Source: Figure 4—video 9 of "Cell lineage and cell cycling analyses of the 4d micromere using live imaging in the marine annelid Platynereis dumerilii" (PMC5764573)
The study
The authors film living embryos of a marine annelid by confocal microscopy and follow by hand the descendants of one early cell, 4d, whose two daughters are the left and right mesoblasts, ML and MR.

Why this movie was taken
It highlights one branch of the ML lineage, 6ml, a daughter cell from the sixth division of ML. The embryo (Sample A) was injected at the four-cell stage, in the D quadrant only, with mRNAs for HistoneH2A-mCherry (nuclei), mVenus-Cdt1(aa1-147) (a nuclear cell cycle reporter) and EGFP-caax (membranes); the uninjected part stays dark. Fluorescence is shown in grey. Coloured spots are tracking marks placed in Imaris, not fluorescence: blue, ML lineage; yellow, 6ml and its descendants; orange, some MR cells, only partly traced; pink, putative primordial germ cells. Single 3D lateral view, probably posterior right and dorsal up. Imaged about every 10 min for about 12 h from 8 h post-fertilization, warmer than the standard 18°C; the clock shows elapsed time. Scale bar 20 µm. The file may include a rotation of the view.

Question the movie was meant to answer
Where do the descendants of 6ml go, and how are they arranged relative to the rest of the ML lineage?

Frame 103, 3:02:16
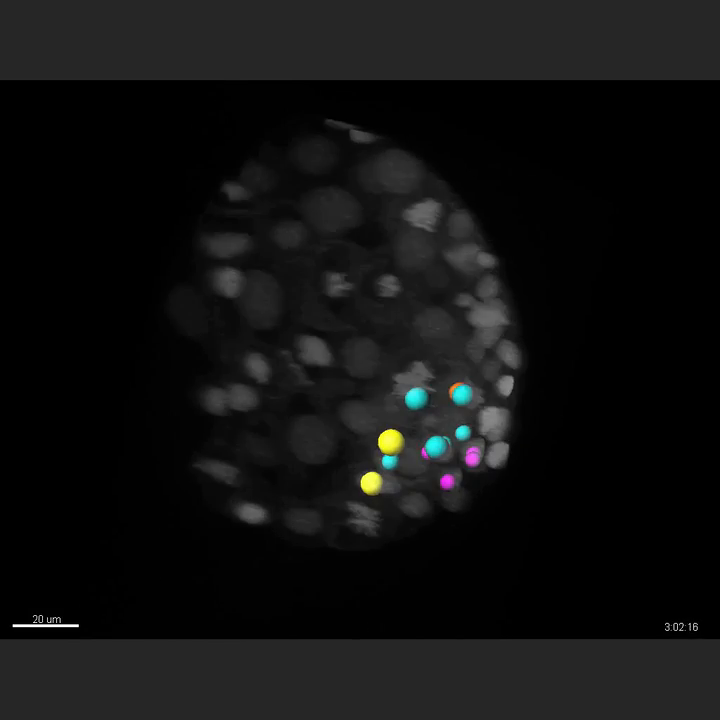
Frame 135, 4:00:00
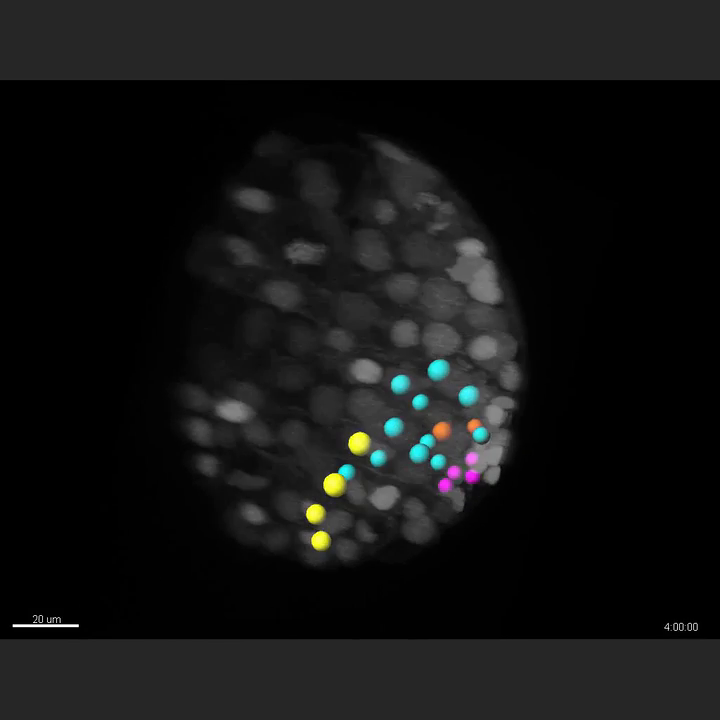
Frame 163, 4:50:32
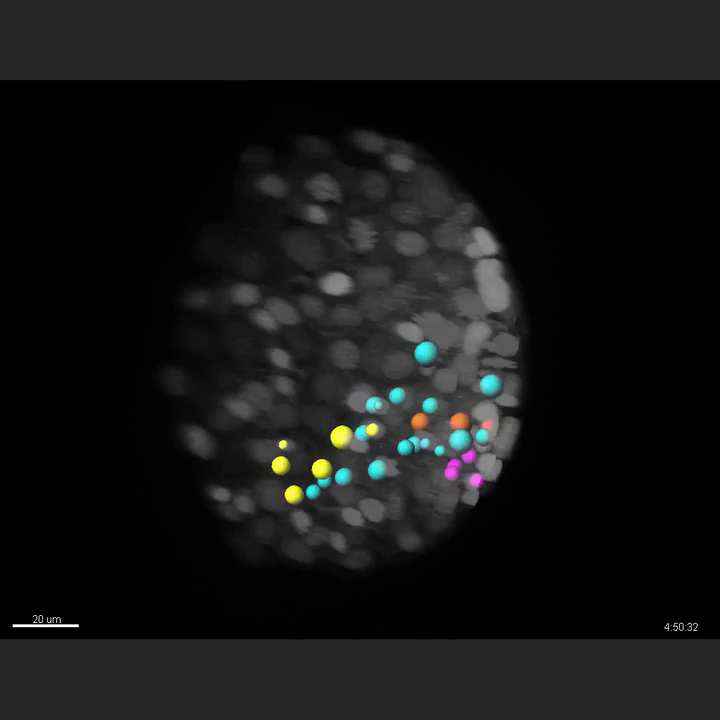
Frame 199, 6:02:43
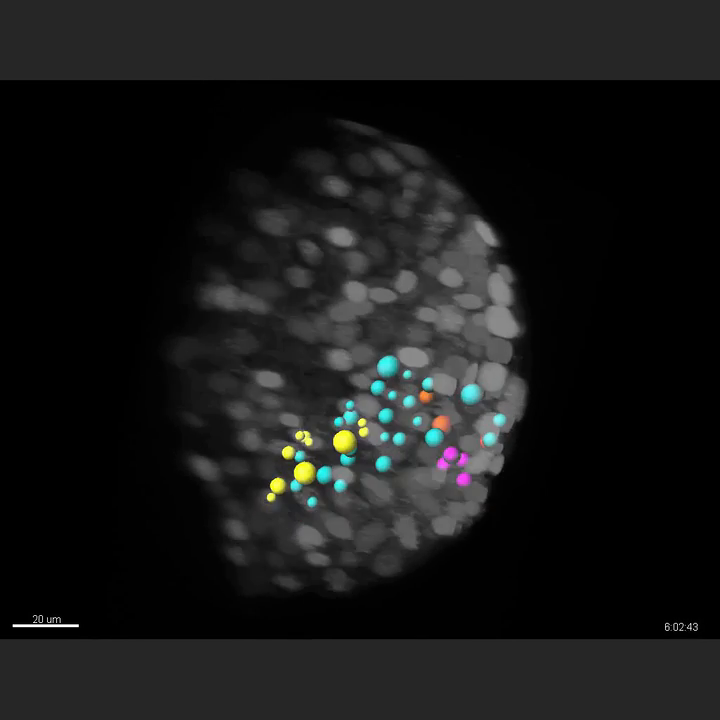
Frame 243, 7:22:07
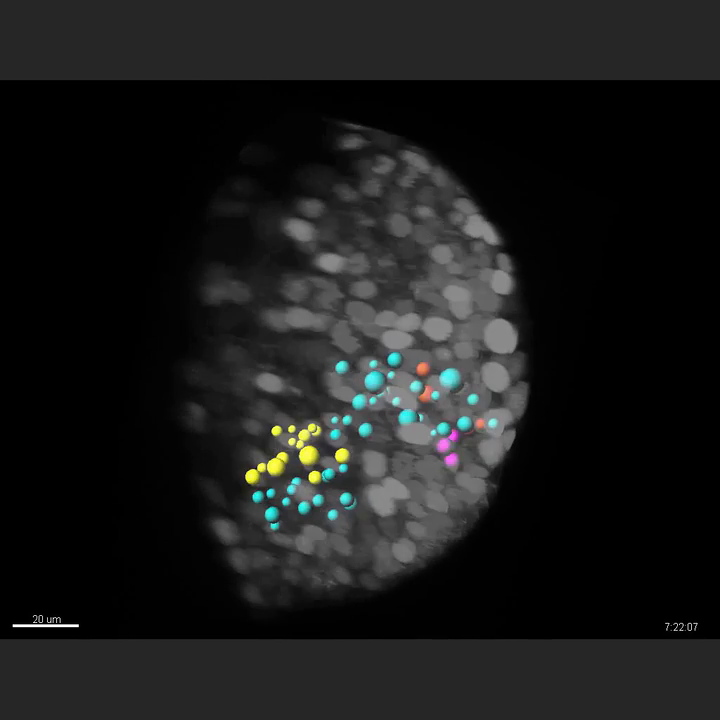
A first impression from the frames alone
The final 5ml-6ml order is acquired by the clones passing each other. Near 4:00 the younger 6ml clone forms the ventral and anterior tip of the band, with the 5ml marks behind it. Between about 4:20 and 7:10 the presumed 5ml cells appear ventral to 6ml, then among its ventral cells, then as a block beyond its ventral edge, while 6ml shifts dorsally. At the end the two clones reach similar anterior limits, so 5ml is more ventral than anterior to 6ml. Birth order alone therefore did not place them: a relative movement set the sequence, and the brief mixing near 6:00 may be the crossing itself. This qualifies the summary's birth-order reading.

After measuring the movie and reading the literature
Two neighbouring mesoderm clones shift past each other
In one tracked worm embryo, the cell group for the front-most muscle block starts behind its younger neighbour and draws level with it over about three hours, while their belly-to-back order, already present at birth, is briefly lost and then restored.

Limits first. This is one side of one embryo, hand tracked, with three or four cells per clone at the key time. Right-side and other-embryo tests could not be run, and a marking error cannot be excluded.

The left mesoblast buds founder cells in turn: 5ml makes the front-most, cryptic block and 6ml the first larval segment. The first reader proposed that the clones pass each other, so that birth order alone did not set their sequence. The 6ml movie does not label 5ml, so I combined it with the authors' 5ml movies, which share its clock.

A relative shift is there. At 3:58, 5ml lies about 10 µm behind and 18 µm medial to 6ml, with no dorsoventral difference. By 7:06 it is level along the anterior axis and 10-13 µm ventral. In 20 of 20 later samples a 5ml cell is more ventral than a 6ml cell with probability at least 0.92, in both views. The picture hardly turns meanwhile, and the test recovers imposed turns. In the posterior view only 10 of 247 spot-steps lie nearer the other clone's earlier spots, which speaks against a gross swap; the lateral view, where the clones overlap, is less clear at 47 of 270. One mark jumps near frame 175.

The interpretation needs correction. 5ml was already ventral just after 6ml's birth, in 6 of 6 lateral and 5 of 5 posterior samples. That lead was lost or reversed in 6 of 9 and 5 of 9 samples at 2:57-4:24, then returned. So the dorsoventral order was restored, not created. The paper offers a reason: the division axis turns clockwise, laying out 5ml, 6ml and 7ml as a fan. That this fan causes the order is inference.

What does change is the anterior position. Both clones move forward, and 5ml gains about 11 µm. It catches up but barely passes: it is farther from the germ cells than 6ml in only 5 of 20 late samples. The neighbouring 6ml-7ml pair never inverts dorsoventrally (28 of 28, lateral view). Mixing near 6:00 is partial.

The source figures opened show the final and 8:10 arrangements and the division axes, not the shift, and the passages read do not describe it. Its remark that later founders are budded more anteriorly implies some catching up. Relocating 4d sub-clones are known in Crepidula. What is left as new is the measured, transient loss of order between two neighbouring segment clones. Whether 5ml migrates, is pushed, or is carried by epiboly is untested.

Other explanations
1) Crossing alone sets the sequence (first reader). For: 5ml starts nearer the pPGCs (50 against 70 µm at 3:58; 65 against 69 at 7:06), so it truly catches up. Against: ventral order already present at birth in 6 of 6 and 5 of 5 samples; 5ml farther than 6ml in only 5 of 20 late samples. About 12%.
2) Depth projection. Against: lateral and posterior views agree from 4:34 on. They disagree in size near 4:00. About 4%.
3) Embryo rotation. Against: in-plane tests with positive controls, and 6ml-7ml does not turn likewise. Out-of-plane rotation was not measured directly. About 4%.
4) Tracking swap. For: marks 10 min apart; one spot jumps near frame 175. In the lateral view 21 of 156 6ml and 26 of 114 5ml spot-steps lie nearer an earlier spot of the other clone. Against: in the posterior view only 4 of 140 and 6 of 107 do, and median steps are small. This is a continuity check, not a retrace of the nuclei; a swap made during marking cannot be excluded. About 10%.

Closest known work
PMC5764573 (opened, source), nearest: same tracks, final order and rotating division axis. New here: the measured loss and return of the DV order, and 5ml drawing level with 6ml. It cites Fischer and Arendt 2013 for the clockwise shift; not read.
PMC3724503 (opened, keyword passages; Crepidula 4d), nearest other paper: teloblast daughter clones relocate after birth (2mL/R progeny separate and move anteriorly; 4mL/R move ventrally relative to the teloblasts). Same: 4d sub-clones change relative position. Different: a snail, non-segmental fates, not neighbouring segment clones. It also describes leech M blast cells as a coherent column.
PMC3348064 and PMC4008618 (not opened; search openings only): Platynereis germ cells/growth zone and twist.
Searches in checks returned nothing on successive mesodermal blast clones crossing.

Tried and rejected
Depth projection: checked with posterior movies. In-plane rotation: short and long steps with imposed 5- and 15-degree controls. 'Order first acquired at 4:00-7:10': rejected by measuring back to 6ml's birth. Full intermingling near 6:00: overlap only partial. A general DV crossing of successive clones: 6ml-7ml does not invert (28 of 28, lateral only). My own earlier wordings, dropped: that 5ml slides ahead of 6ml (only 5 of 20 late samples), that the shift is mainly 6ml retreating (it mostly returns by 7:06), and a 6ml-7ml range of 13-31 µm (it is 11.7-30.9). A nearest-neighbour continuity test is weak in the lateral view because the clones overlap there. A check returned nothing; checks cropped the clock wrongly. Folders of movies I had not opened were on disk and were not used. Could not be run: right side, other embryos, out-of-plane rotation, independent retracking.

